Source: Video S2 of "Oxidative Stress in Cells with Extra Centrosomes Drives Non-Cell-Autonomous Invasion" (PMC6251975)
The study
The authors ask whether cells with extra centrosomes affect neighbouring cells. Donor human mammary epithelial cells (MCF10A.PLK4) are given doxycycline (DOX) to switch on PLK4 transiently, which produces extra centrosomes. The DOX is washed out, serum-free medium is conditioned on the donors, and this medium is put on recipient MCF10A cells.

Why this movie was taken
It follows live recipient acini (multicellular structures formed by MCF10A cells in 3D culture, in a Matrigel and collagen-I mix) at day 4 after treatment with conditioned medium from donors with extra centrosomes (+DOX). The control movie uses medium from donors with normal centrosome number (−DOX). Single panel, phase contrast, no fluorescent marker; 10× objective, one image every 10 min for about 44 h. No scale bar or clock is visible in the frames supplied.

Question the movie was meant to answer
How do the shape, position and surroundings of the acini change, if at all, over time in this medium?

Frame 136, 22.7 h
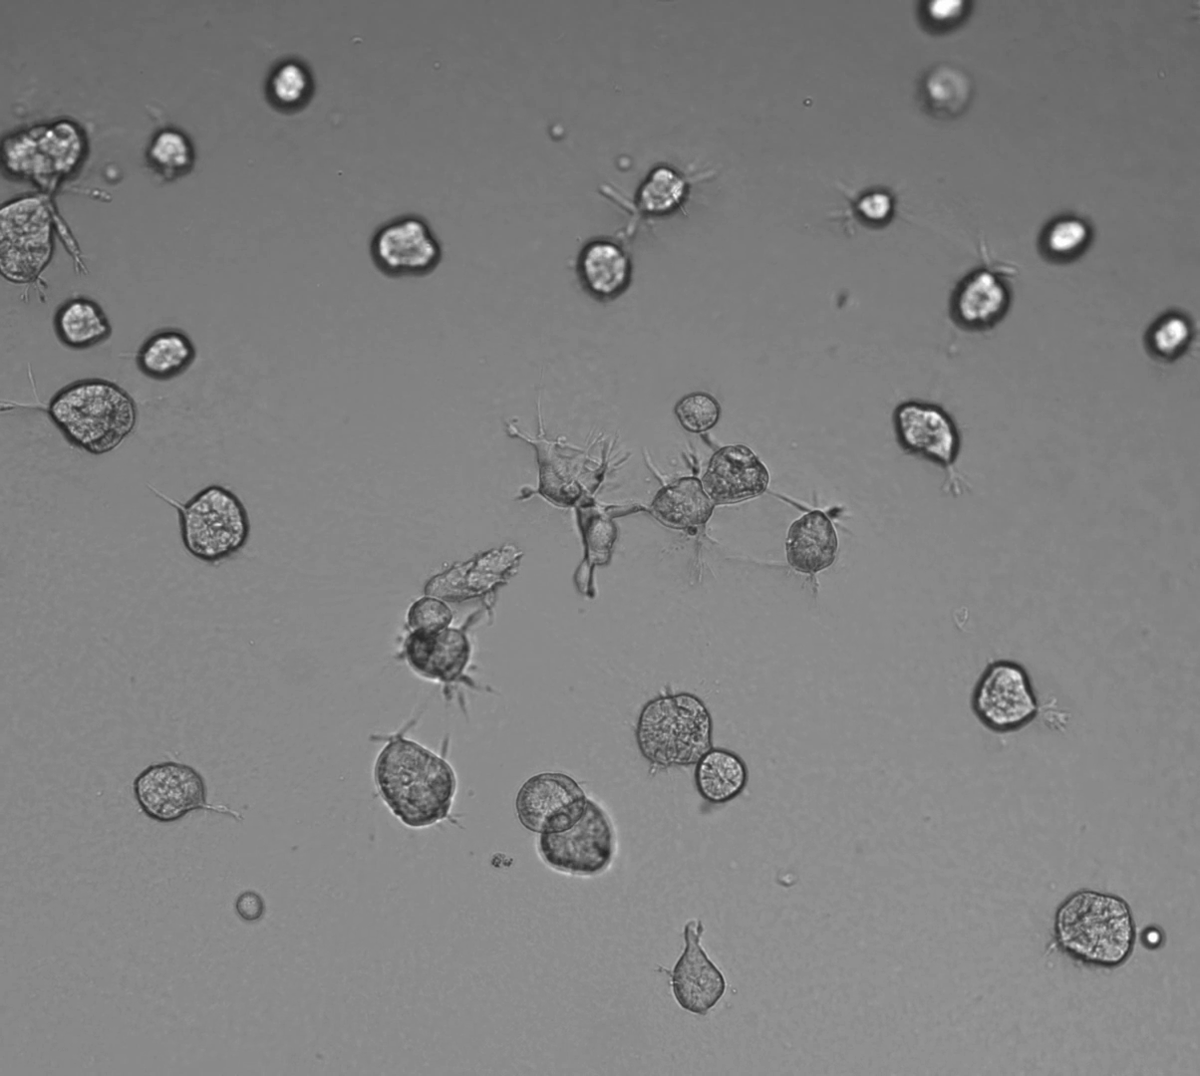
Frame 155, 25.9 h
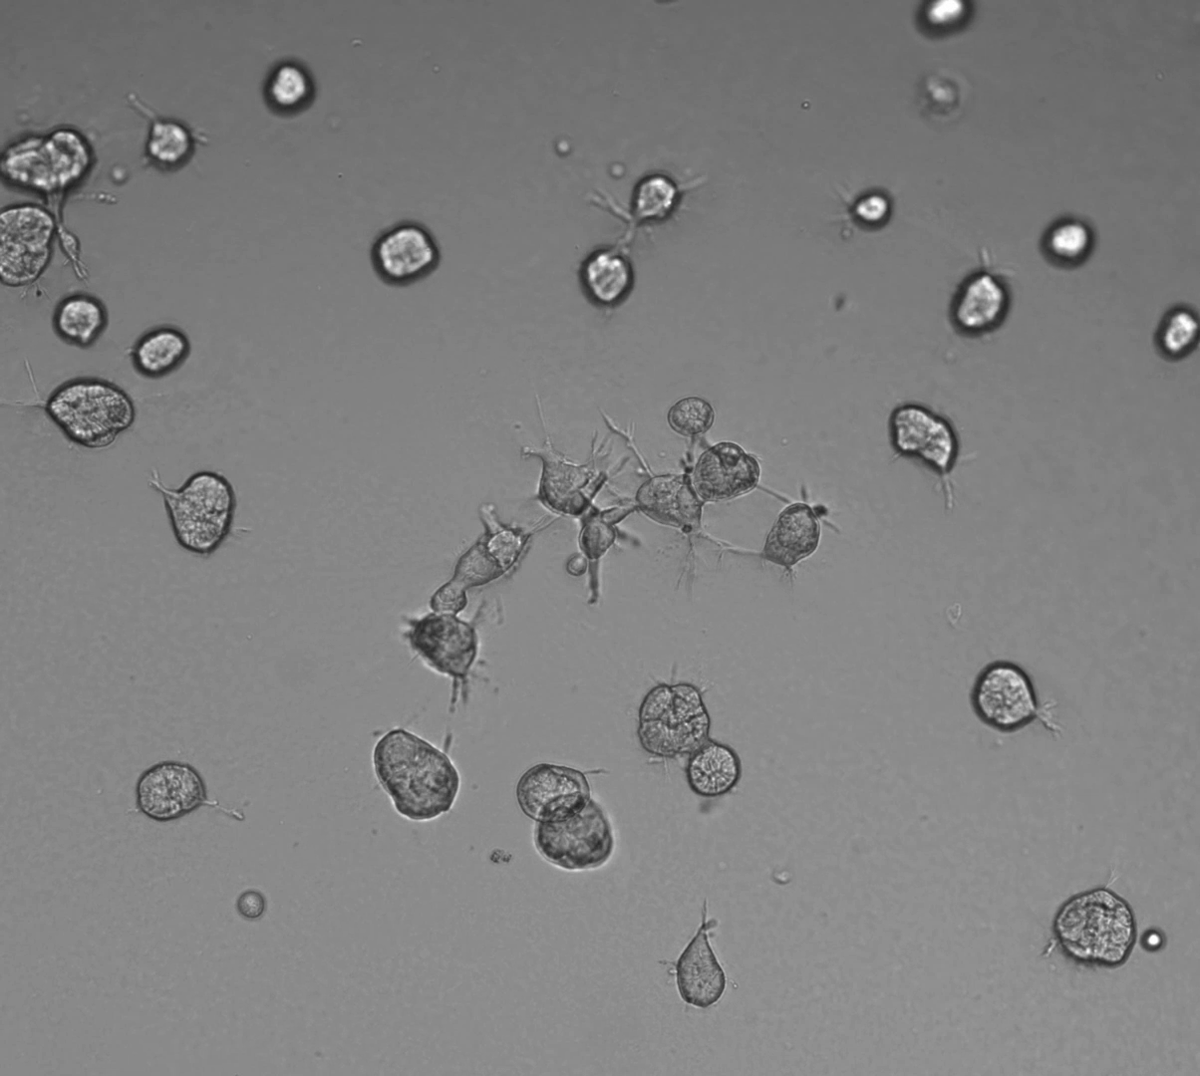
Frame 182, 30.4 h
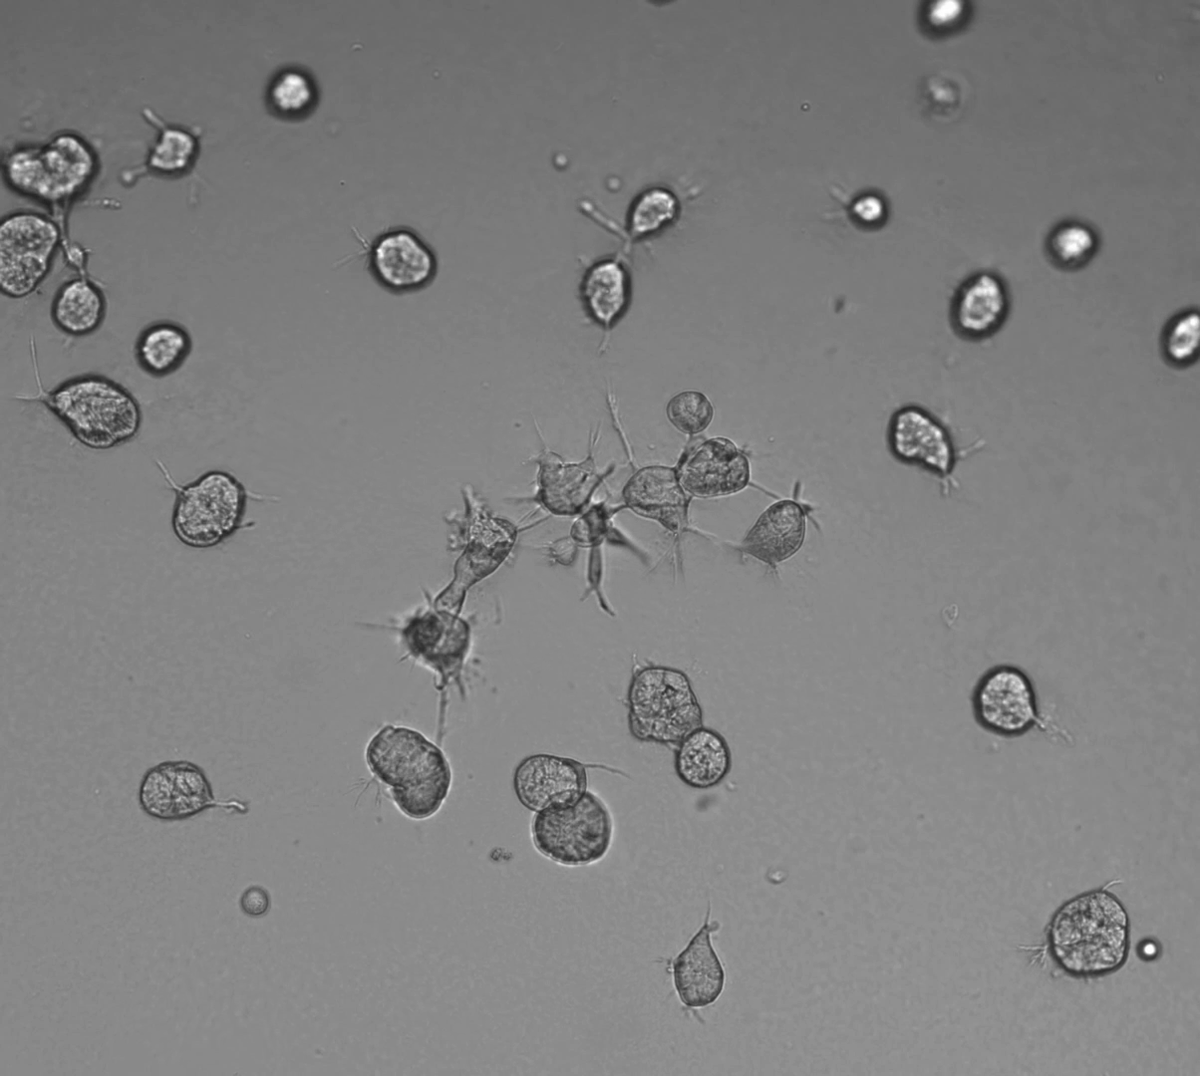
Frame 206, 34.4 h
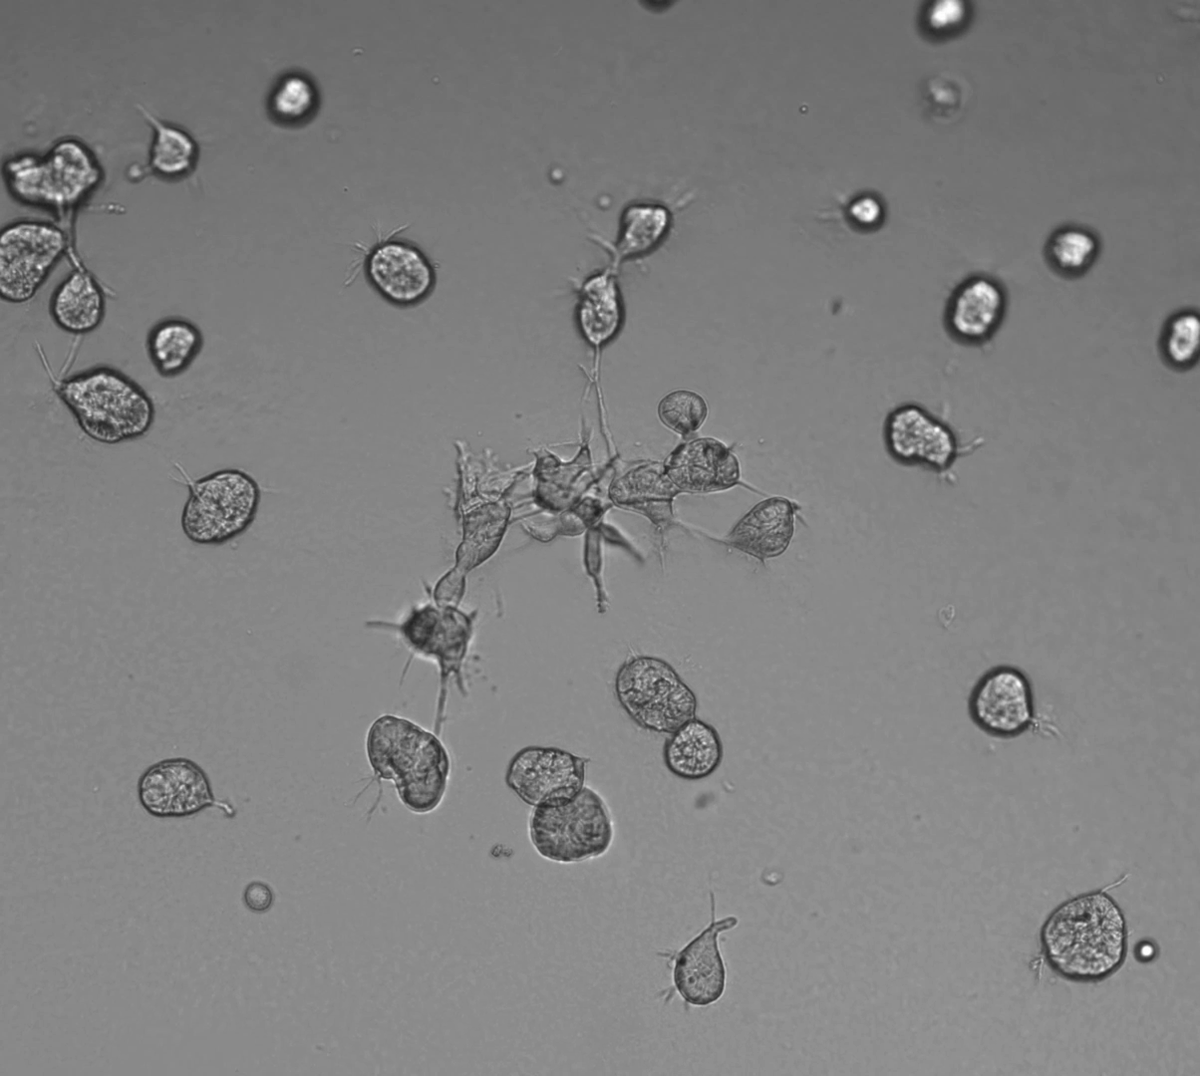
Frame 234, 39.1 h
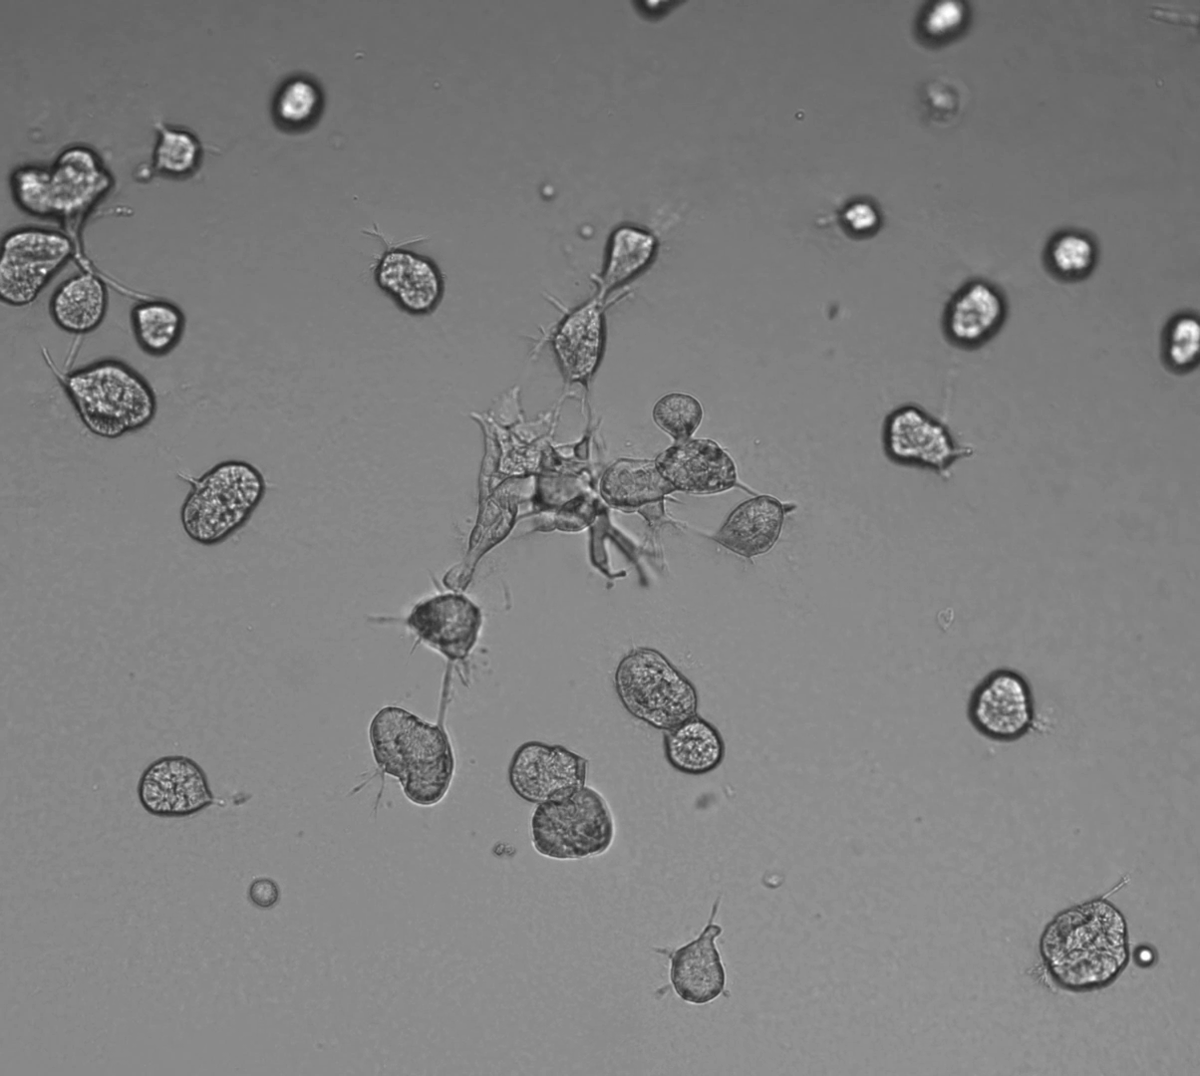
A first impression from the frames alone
Unlinked acini become ovals, at least two with long axes pointing roughly at the contracting hub. Frames: the large member of the lower touching pair changes from round or scalloped to a smooth oval by about 34 h, and its long axis points toward the hub. The acinus to the upper left also becomes oval by about 36 h, roughly along the hub direction, and later extends a process from the end facing away. The acinus to the left elongates too, but fits the direction less well. None has a visible cell link to the hub. Inference: contractile strain carried by the gel may stretch or polarise bystander acini before contact, so a few invaders could change the shape of non-invading neighbours mechanically as well as through the medium. The earlier notes report inward displacement but not oriented deformation.

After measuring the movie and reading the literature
Ovals are real; pointing at hub is unproven
Some breast-cell clusters with no visible link to a contracting knot of cells do become oval while the nearby gel is pulled inward, but only 4 of 17 such ovals or near-rounds point within 30 degrees of the knot, no more than chance, and a few similar ovals are present in the knot-free control movie.

The claim that unlinked acini point at the contracting hub fails its main test: 4 of 17 have late long axes within 30 degrees of it, where chance expects 5.7. The tests that could show cause, collagen imaging with hub ablation or myosin inhibition, cannot be run on these files.

The ovals themselves are real. All three named acini become oval late in the movie: the large member of the lower touching pair goes from an aspect ratio of 1.03 to 1.44, the left acinus from 1.09 to 1.56, the upper-left one from about 1.1 to 1.29. The upper-left acinus was already oval, on another axis, at frame 41. The gel pull is real too: 11 of 12 debris or bead tracers move toward the hub, by as much as 152 pixels, while control objects scatter by under 3. Six of the 17 acini nevertheless move outward. Inward pull on collagen by cell clusters is known (PMC7192581).

Only the upper-left acinus points well at the hub, 6 degrees off. The pair member is 36 degrees off, turns away from the hub as it lengthens, and lies closer to the direction of its touching partner; the left acinus is 39 degrees off. Over all 17, mean alignment is 0.06 (p=0.36), and a third of arbitrary hub positions do as well. Local gel strain does not predict the axes (p=0.39), and for late frames its sign is negative.

Some results lean the other way. The eight acini above 1.2 point toward the hub more than chance (p=0.03), but the cut-off was chosen afterwards and the result weakens at 1.1, 1.25 and 1.3. Several strain settings give p of 0.06-0.07. More acini pass 1.2 here (8 of 17) than in the control (2 of 15; p=0.06), and the strong ovals here all began round, while two of the three control ones did not. So elongation may be commoner in this field; overall shape gain does not differ (p=0.60).

What is seen is late ovals in a moving gel, without demonstrated orientation. The cause is untested. I favour independent growth and turning, with local contacts, as the simplest account, because one control acinus becomes oval with no hub and axes wander for hours. The power check assumes acini fully follow the strain, so a weak or selective response in this one field remains possible. Figures 1-4 and S1 of the source do not report the effect. PMC3972096 already shows MCF10A structures elongating along aligned collagen.

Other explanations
1. Hub contraction strains or polarises bystanders (about 15% as a general effect; about 30% for the upper-left acinus alone). For: 11 of 12 tracers move inward; the gel-derived axis ratio is 1.12-1.35; in the pair, most displacement (69 of about 88 px) precedes elongation, so the order is allowed; the upper-left acinus fits in direction and late strain; subset p=0.03. Against: 4 of 17 within 30 deg; the pair member's partner stays near 1.13-1.17; the left acinus lengthens with only about 15 px net inward motion and full-run strain axis 65 deg off; acinus 18 (AR 1.37) elongates while moving outward; the pair member matches full-run strain (3 deg) but is near perpendicular for f136-263 shape change. For the left acinus the late-window match is good (0.75-0.96), which counts for this rival. Decisive tests (collagen imaging, hub ablation, myosin inhibition) cannot be run on these files.
2. The touching partner sets the pair member's axis (about 35% for that acinus). For: late axis 34-42 deg, partner 55-56, so 13-22 off against 36 for the hub. Against: contact is present from f1 while the oval appears near f190.
3. Medium-driven elongation without orientation (about 15%). For: 8 of 17 against 2 of 15, p=0.06. Against: AR gain p=0.60; one field per condition.
4. Own protrusions or the second cluster. For: protrusions on several ovals. Against: on the left acinus the protrusion leaves the side of the oval.
5. Focus halos lower AR and could hide weak effects; they do not create the three ovals. All outlines are 2D projections.

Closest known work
PMC3972096 (passages opened) is nearest: MCF10A structures in collagen/Matrigel elongate along aligned collagen fibres, and Matrigel keeps them round. Same cells and similar gel; there the alignment is local and self-made, here the proposed cause is a distant hub. PMC7192581 (passages opened): tumour spheroids deform collagen radially inward, tracked in brightfield; same kind of gel pull, no bystander shape test in the passages read. Only openings seen, not opened: PMC8115695 (organoid branches plastically reorganise collagen) and PMC10903482 (persistent rotation in mammary alveoli); PMC3933569 (cells align parallel to steady stretch on collagen gels). Earlier work on mechanically interacting mammary acini is recalled from memory only; searches did not return it. Left as new: nothing established; oriented bystander deformation would be new relative to the passages read, but it was not shown here.

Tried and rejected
Hub-axis test in four time windows (f100-135: 0.23, p=0.10; f136-199: 0.18, p=0.14; f1-41: 0.13, p=0.22), near only, without touching pairs (0.35, p=0.14), and on shape change (near: 0.29, p=0.13); AR-threshold sweep; hub grid and five hub definitions; local strain from 34-37 tracers at widths 120-240 px and several windows; control against a phantom hub (0.03, p=0.44). Main-control comparisons of round-to-oval counts. The AR>1.2 result was not accepted because it is cut-off dependent and one of many tests. First segmentation merged touching acini and protrusions; replaced by watershed plus opening, which lost the left member of the lower-centre pair, so that acinus is not among the 17. A check failed on syntax and was rerun as a check. Corrected from the first draft: 11, not 10, of 12 tracers move inward.

